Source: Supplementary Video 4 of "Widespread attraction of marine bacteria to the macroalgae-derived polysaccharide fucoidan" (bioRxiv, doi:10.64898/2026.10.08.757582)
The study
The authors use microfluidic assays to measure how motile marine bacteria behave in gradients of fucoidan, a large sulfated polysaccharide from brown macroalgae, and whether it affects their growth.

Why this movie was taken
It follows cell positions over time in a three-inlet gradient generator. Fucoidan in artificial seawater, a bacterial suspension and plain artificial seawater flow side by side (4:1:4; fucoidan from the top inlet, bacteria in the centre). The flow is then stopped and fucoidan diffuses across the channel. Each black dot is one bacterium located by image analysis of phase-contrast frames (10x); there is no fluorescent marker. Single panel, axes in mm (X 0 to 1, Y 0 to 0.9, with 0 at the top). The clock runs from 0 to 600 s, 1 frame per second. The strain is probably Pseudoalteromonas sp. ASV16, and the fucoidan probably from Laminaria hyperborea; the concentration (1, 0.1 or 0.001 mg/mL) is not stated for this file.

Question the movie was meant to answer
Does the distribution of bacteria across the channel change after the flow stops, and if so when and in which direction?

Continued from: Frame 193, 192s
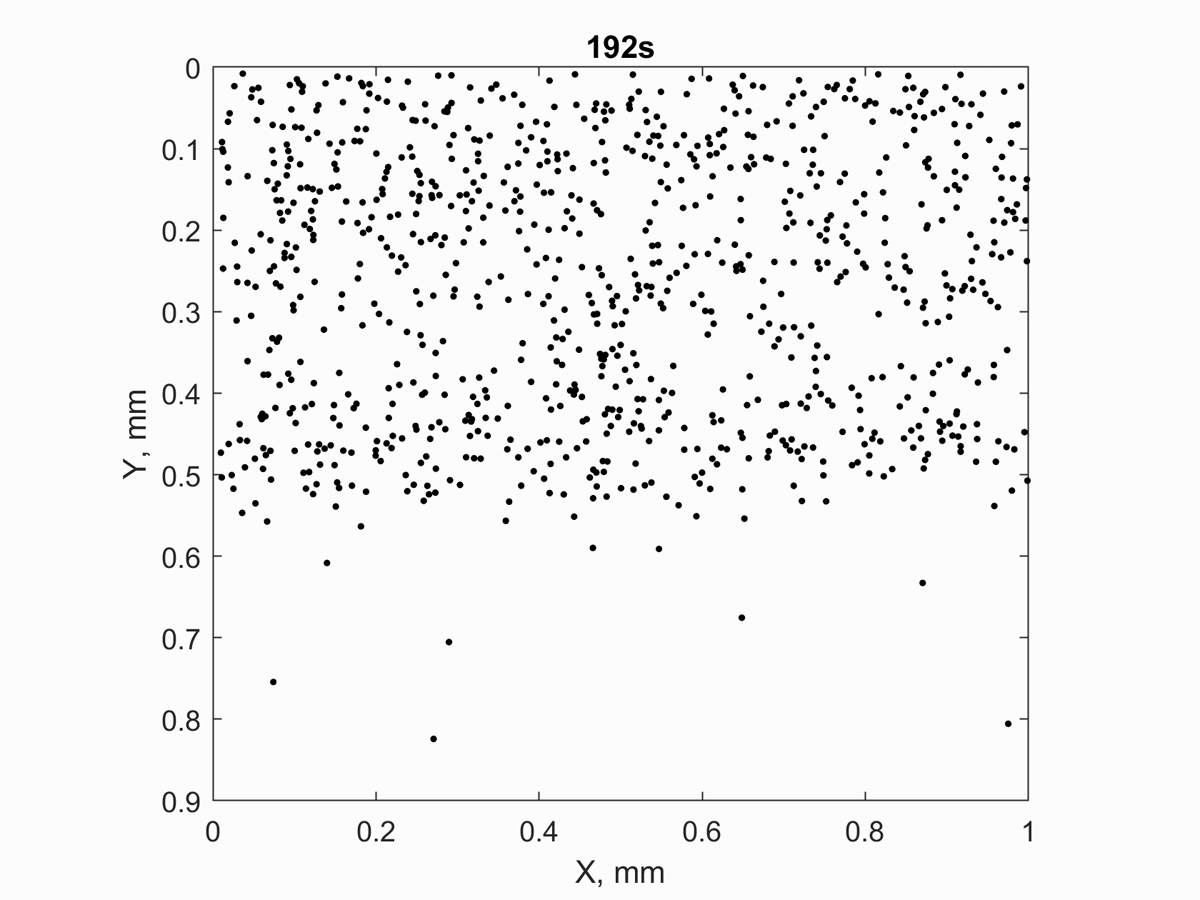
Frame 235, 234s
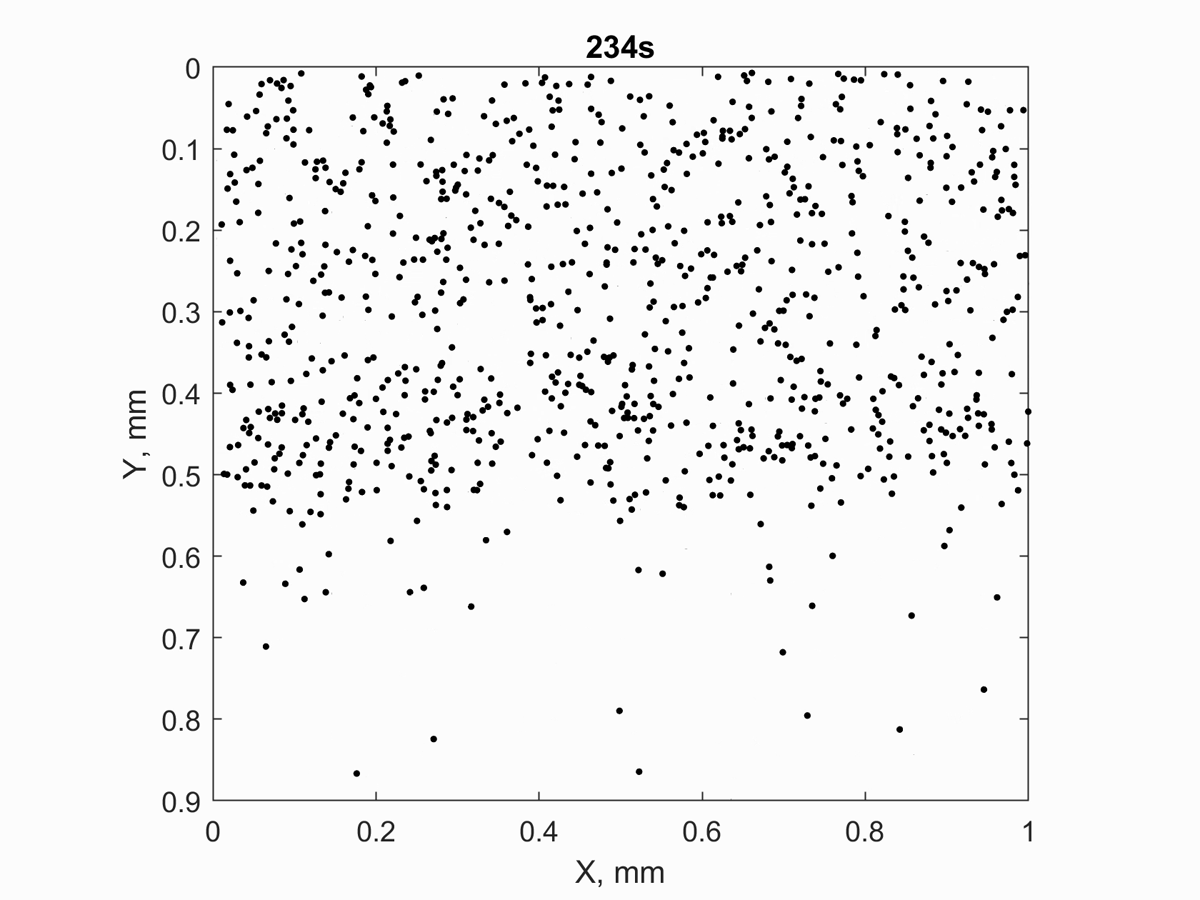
The swimmers have now almost erased the gap between the fucoidan-side crowd and the central band. Cells thin out within 0.2 mm of the wall and fill the zone from 0.28 to 0.38 mm, leaving only a weak dip near 0.3 to 0.35 mm, which still fits unbiased wandering through fairly uniform polymer. Two small groups, near 0.36 and 0.43 mm, hold their places while neighbours reshuffle, so part of the band is probably attached.

On the plain-seawater side, swimmers now enter in growing numbers. Detected cells beyond 0.58 mm rise from nine to about fourteen by 206 s, hover there until 220 s, then reach about thirty. Apart from the stuck cell near 0.82 mm, their positions keep changing. This exceeds the trendless fluctuation I described earlier, but needs to persist. A flattening gradient that lets more cells escape, or fucoidan spreading beyond the band, could explain it; so could random leakage. The fucoidan side still holds far more cells.

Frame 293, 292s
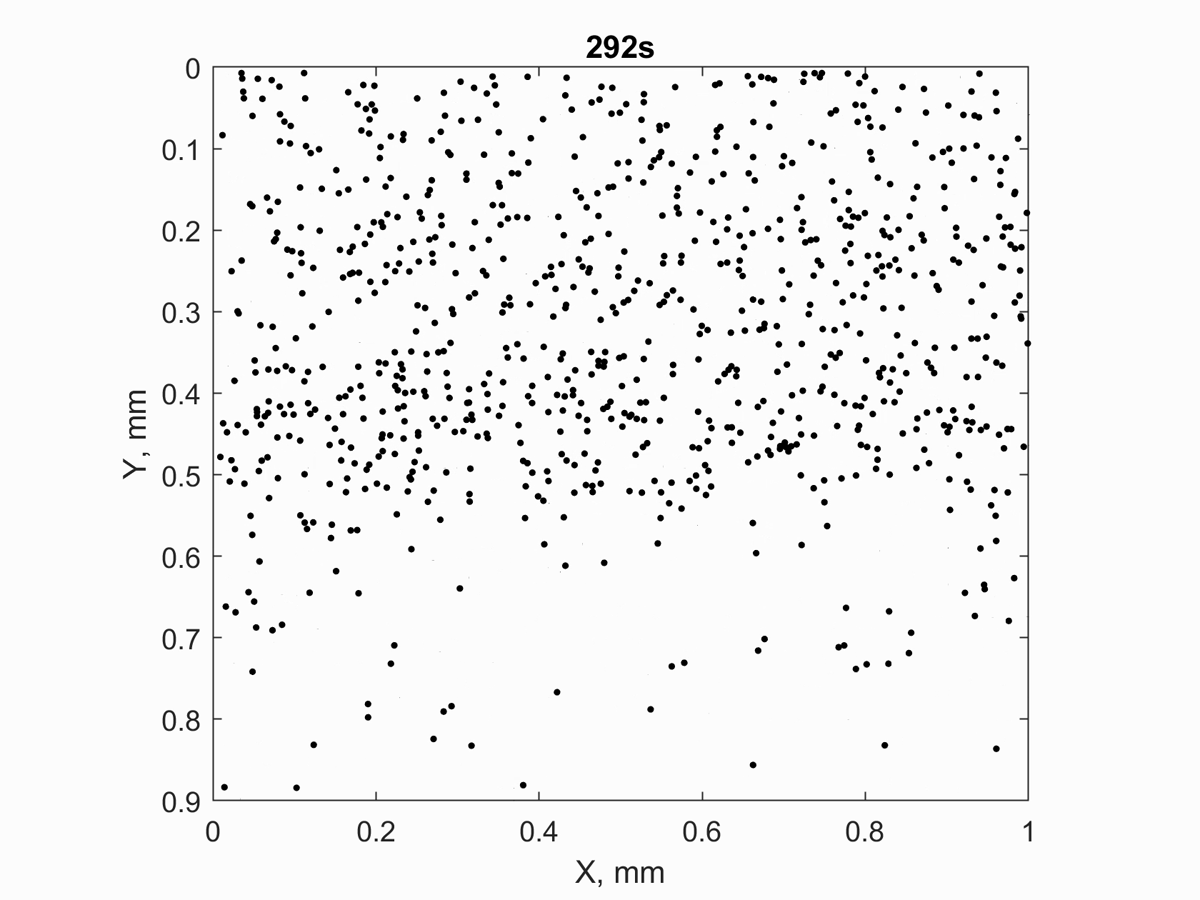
The swimmers are now spreading into the plain seawater in earnest, so the increase I wanted to see persist has done so. Detected cells beyond 0.58 mm dip from about thirty to the low twenties at 244 s, recover by 264 s, then climb to between fifty and sixty. Apart from the stuck cell near 0.82 mm, their positions keep changing and they extend to the far wall, so these are probably motile cells exploring the whole stream.

The likeliest reading is weaker retention: as fucoidan spreads through and past the band, its gradient flattens and fewer outbound cells are turned back. Slow random leakage would also fill this side, so the rise alone does not prove a fading bias. Density remains several times higher on the fucoidan side, where the strip near the wall looks slightly thinner.

The central band stays densest and its edge near 0.53 mm is still recognisable. A tight group near 0.46 mm hardly moves, again pointing to attached cells.

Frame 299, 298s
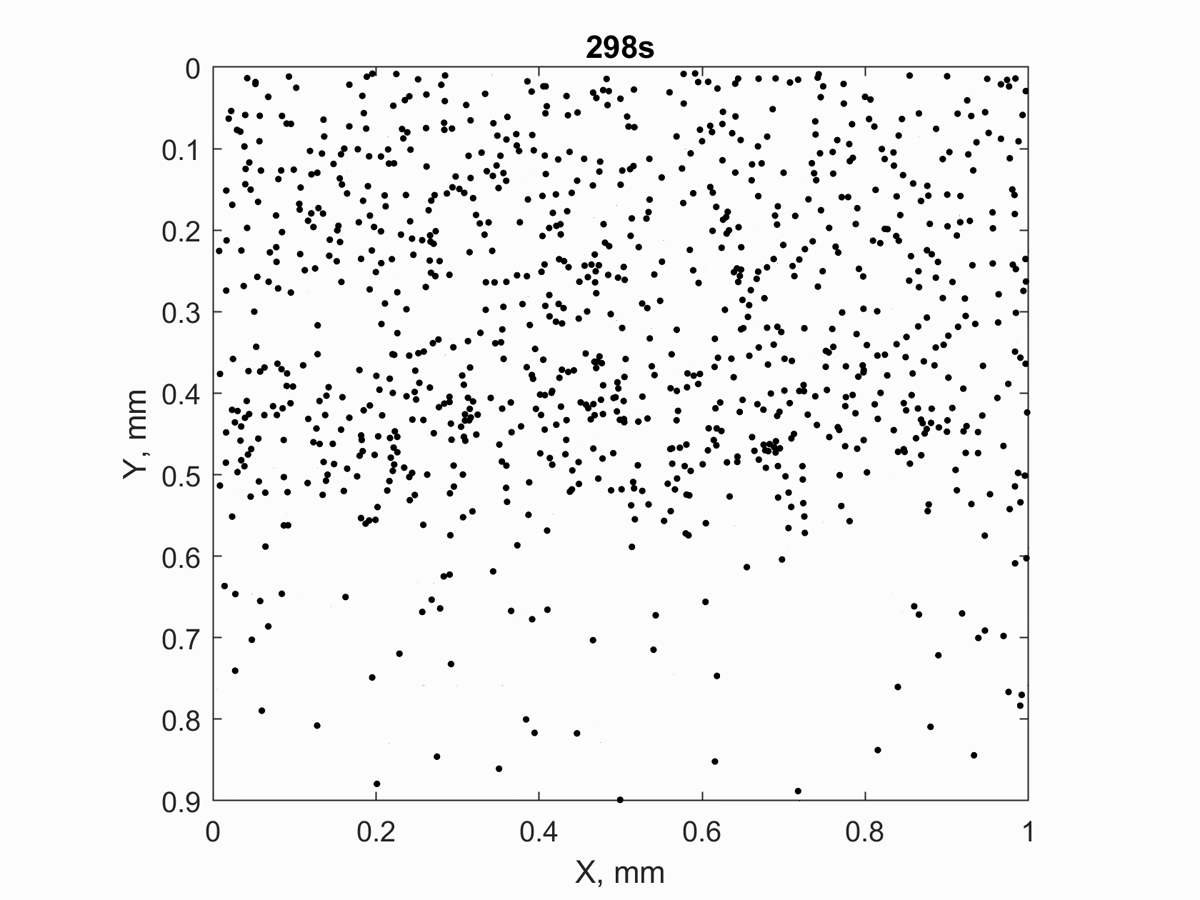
The system is close to steady over these six seconds: swimmers keep exchanging across the channel while their overall distribution barely changes. Plain seawater still holds roughly fifty to sixty detected cells beyond 0.58 mm. Almost none keeps its place from one moment to the next, so this total probably reflects a turnover of motile cells entering, leaving and swimming in and out of focus. The level reached at 292 s has therefore held, but this is too short to tell whether filling continues. The fucoidan side also reshuffles, with patches forming and dissolving, yet stays several times denser.

The slow fraction is clearer. A group near 0.36 mm keeps its arrangement while creeping along the channel at about 1 µm/s, and the group near 0.46 mm shifts the same way at perhaps 3 µm/s while loosening. I called the latter attached; weakly motile cells carried by residual flow now fit better. Neither group moves detectably toward fucoidan, so the persistent band is poor evidence for attraction.

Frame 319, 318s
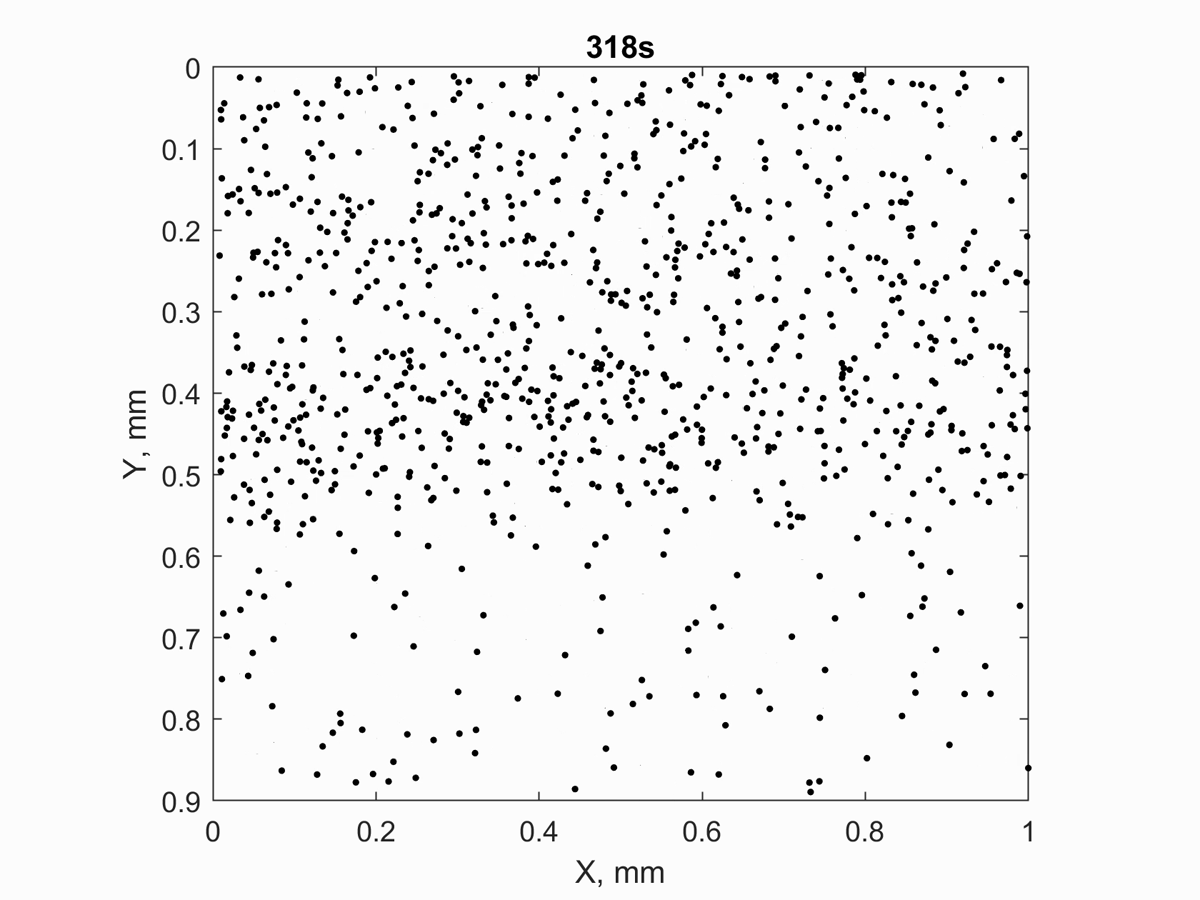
The swimmers are still filling the plain seawater, so the pause I saw up to 298 s was brief. Detected cells beyond 0.58 mm rise unevenly, with a dip at 308 s, from just under sixty to about ninety-five. Most of the gain lies beyond 0.75 mm, where numbers more than double, making cells about as dense near the far wall as just past the band. Swimmers that get beyond the band thus seem to roam freely, with no sign of retention there.

Density still steps up sharply near 0.55 mm, and the fucoidan side remains roughly four times denser. Weakening bias around the spreading polymer could produce this leak, but so could slow random escape past a poorly motile band.

The creep along the channel slows after about 304 s and resumes at nearly 4 µm/s from 314 s, shared by slow cells across the field, so it is intermittent residual flow. The group near 0.36 mm largely holds its place against it, probably because some of its cells are attached. The one near 0.46 mm is carried along and disperses, which fits unattached, weakly motile cells.

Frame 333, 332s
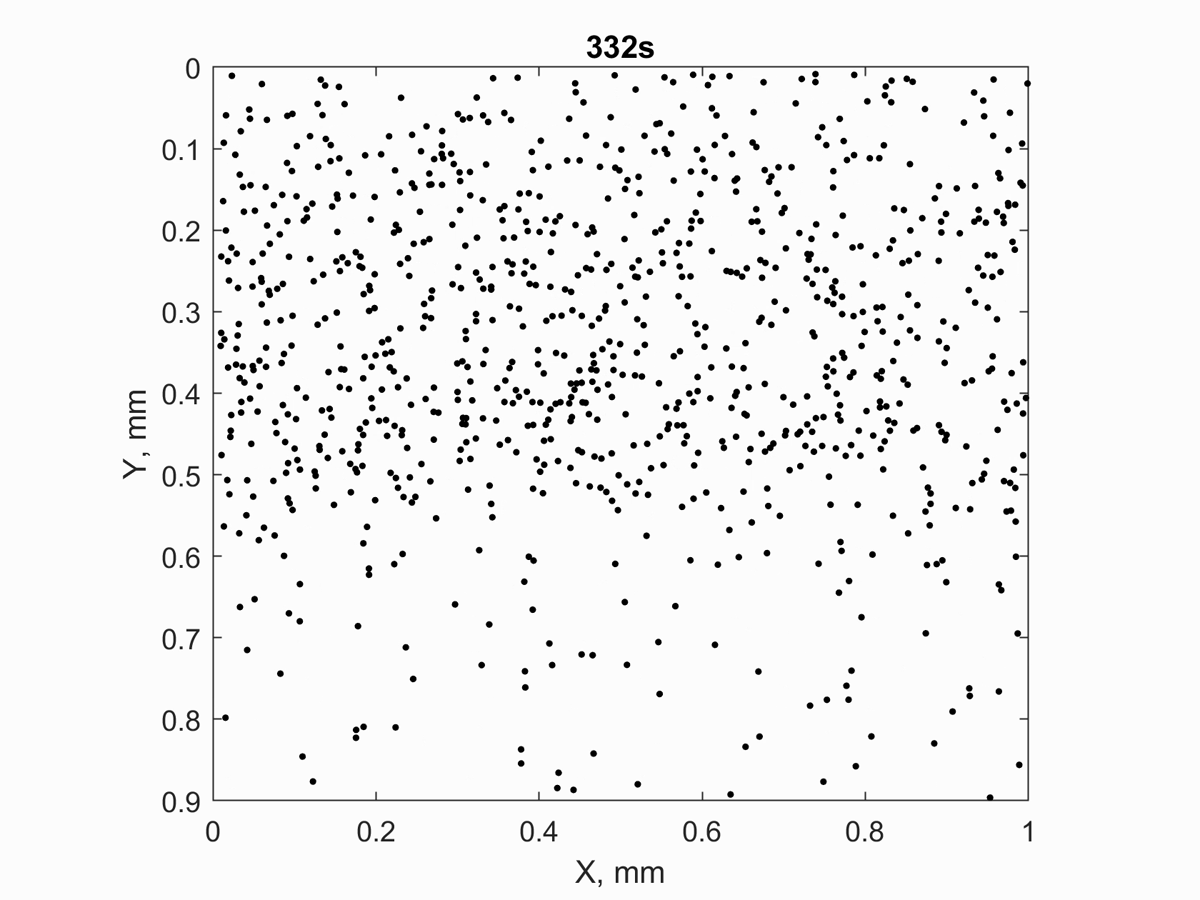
The swimmers exchange across the channel with little net change over these 14 seconds. In plain seawater, detected cells beyond 0.58 mm fluctuate between roughly 90 and 110, ending near 90, so the level reached at 318 s broadly holds without a clear further rise. Few keep their positions, which fits motile cells roaming rather than settling.

Beyond 0.75 mm, cells drop from just under fifty to the mid-thirties, so the surge toward the far wall that I described at 318 s was partly a passing fluctuation.

On the fucoidan side, the dip near 0.3 mm fills, reopens in patches and fills again, leaving crowd and band nearly continuous at the end, as unbiased wandering would probably produce. A loose group near 0.37 mm still appears in about the same place, perhaps slow cells. Density still falls abruptly near 0.55 mm and remains several times higher toward fucoidan, so the asymmetry outlasts rapid mixing on either side. Residual bias at the spreading gradient could maintain it, but slow escape from the lopsided start could too.

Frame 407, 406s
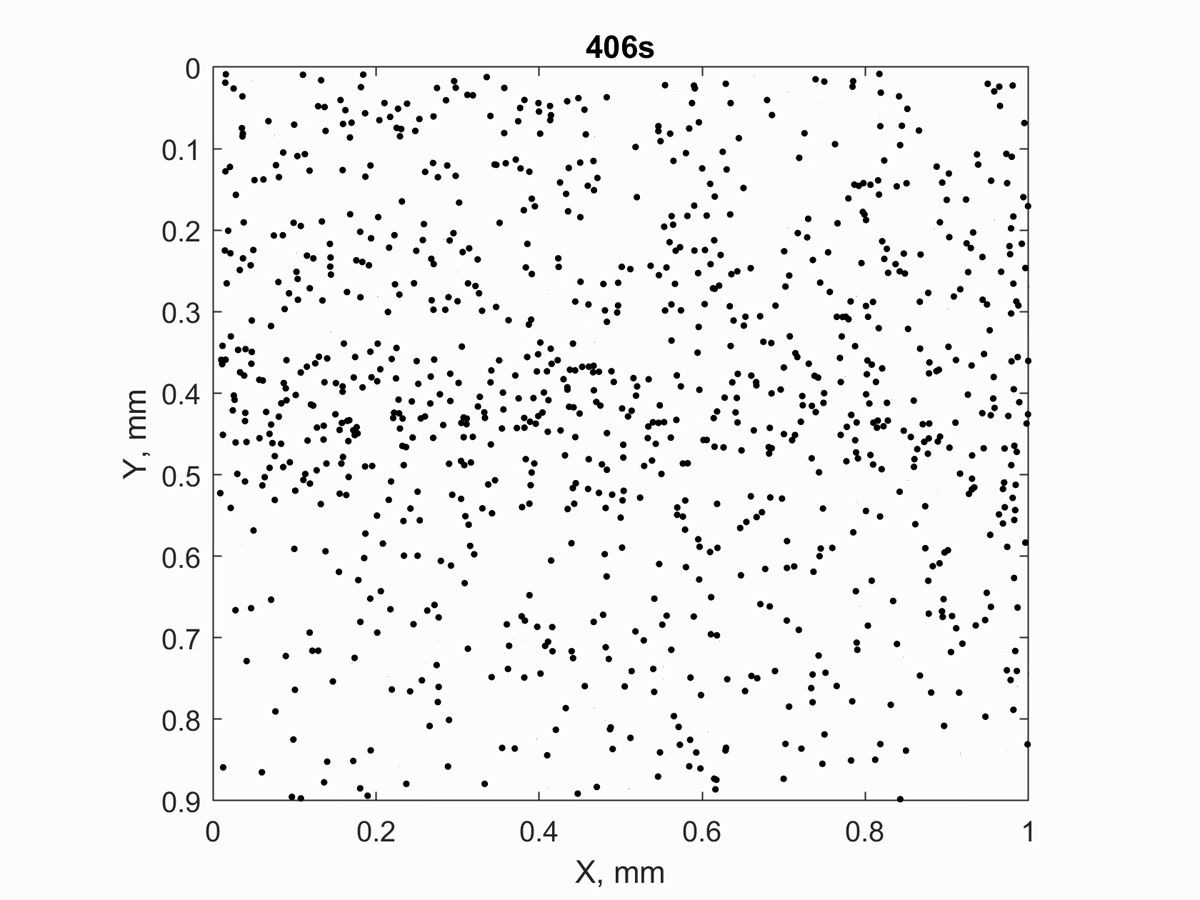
The swimmers are now moving on balance from the fucoidan side into the plain seawater, so the asymmetry is fading. Detected cells beyond 0.58 mm climb from about 90 to 140 by 368 s and, after a plateau near 155 to 160 around 394 s, reach about 180 to 200, and the sharp fall near 0.55 mm softens. The fucoidan side thins, leaving it less than twice as dense as the seawater instead of several times. Weakening retention, as a chemical gradient flattens or the cells adapt, would produce this. Random mixing alone fits poorly: swimmers that can fill this side within about three minutes would not have left it nearly empty for the first 200 s. No dense front advances with the expected spread of the polymer.

As the surrounding swimmers thin out, the central band stands out again at about 0.34 to 0.5 mm, so the merging I described at 332 s did not last. A small group near 0.37 mm still sits in place, and slow cells make up more than half of the band. Its peak lies some 50 µm closer to fucoidan than at the start, because slow cells have been lost from its seawater edge and have appeared on its fucoidan edge. Very slow drift, or swimmers stopping there, could explain that.

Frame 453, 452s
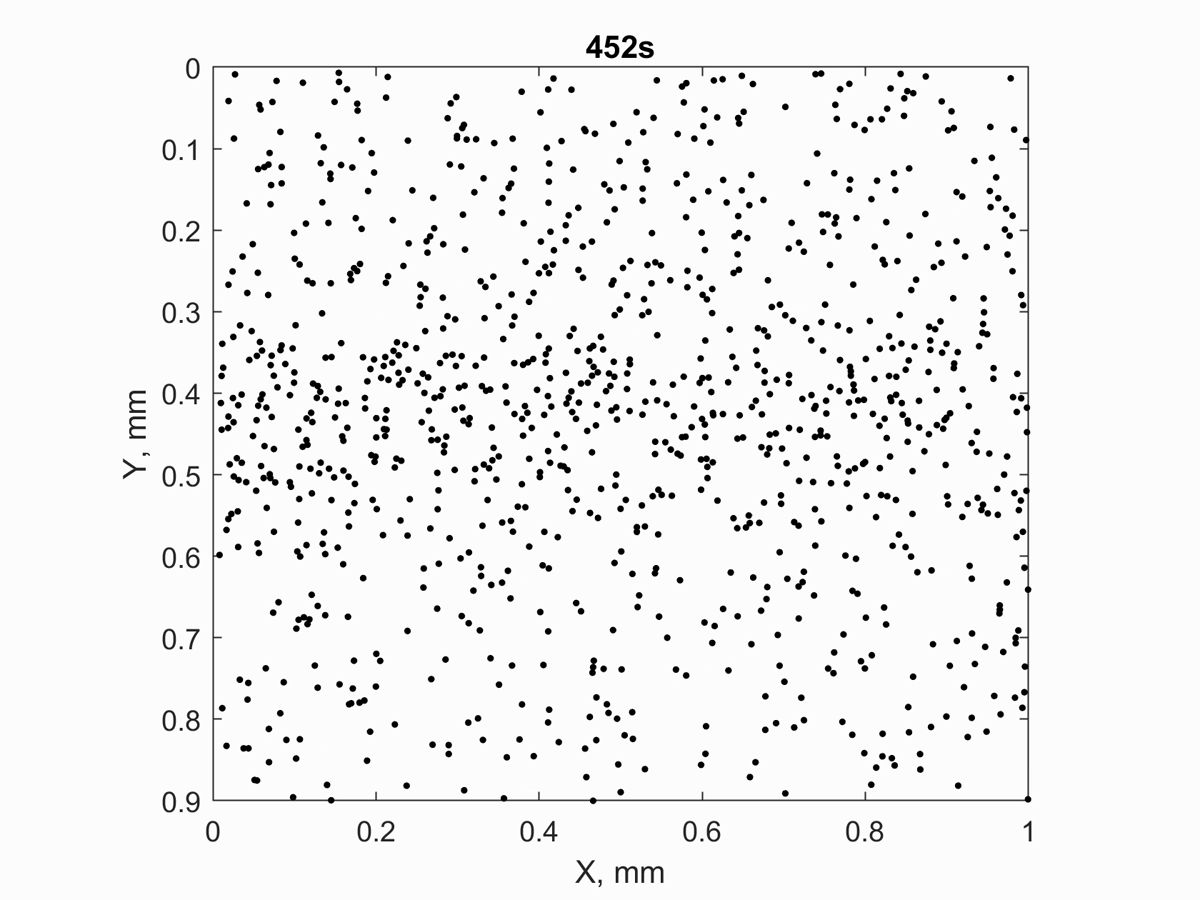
The swimmers have nearly equalised across the two flanks, so net exchange is slowing. In plain seawater, detected cells beyond 0.58 mm dip to about 170 early in the interval, then recover to roughly 200 to 230, only slightly above the 406 s level. The fucoidan side rebounds as patches near 0.2 to 0.3 mm form and dissolve before it thins again, so part of the drop I reported at 406 s was fluctuation. Its remaining excess is modest, which fits random mixing with little bias left.

The central band persists at about 0.33 to 0.52 mm, with a looser fringe toward plain seawater. It is now about one and a half times its starting width, somewhat more than Brownian motion of non-motile cells would probably produce. Rather more than half of its cells hardly move, including a small group near 0.37 mm; the rest change places. Those swimmers are little denser in the band than on its fucoidan flank, so the band stands out because of its slow cells, and attraction is not needed to hold it. It shows no further shift toward fucoidan.

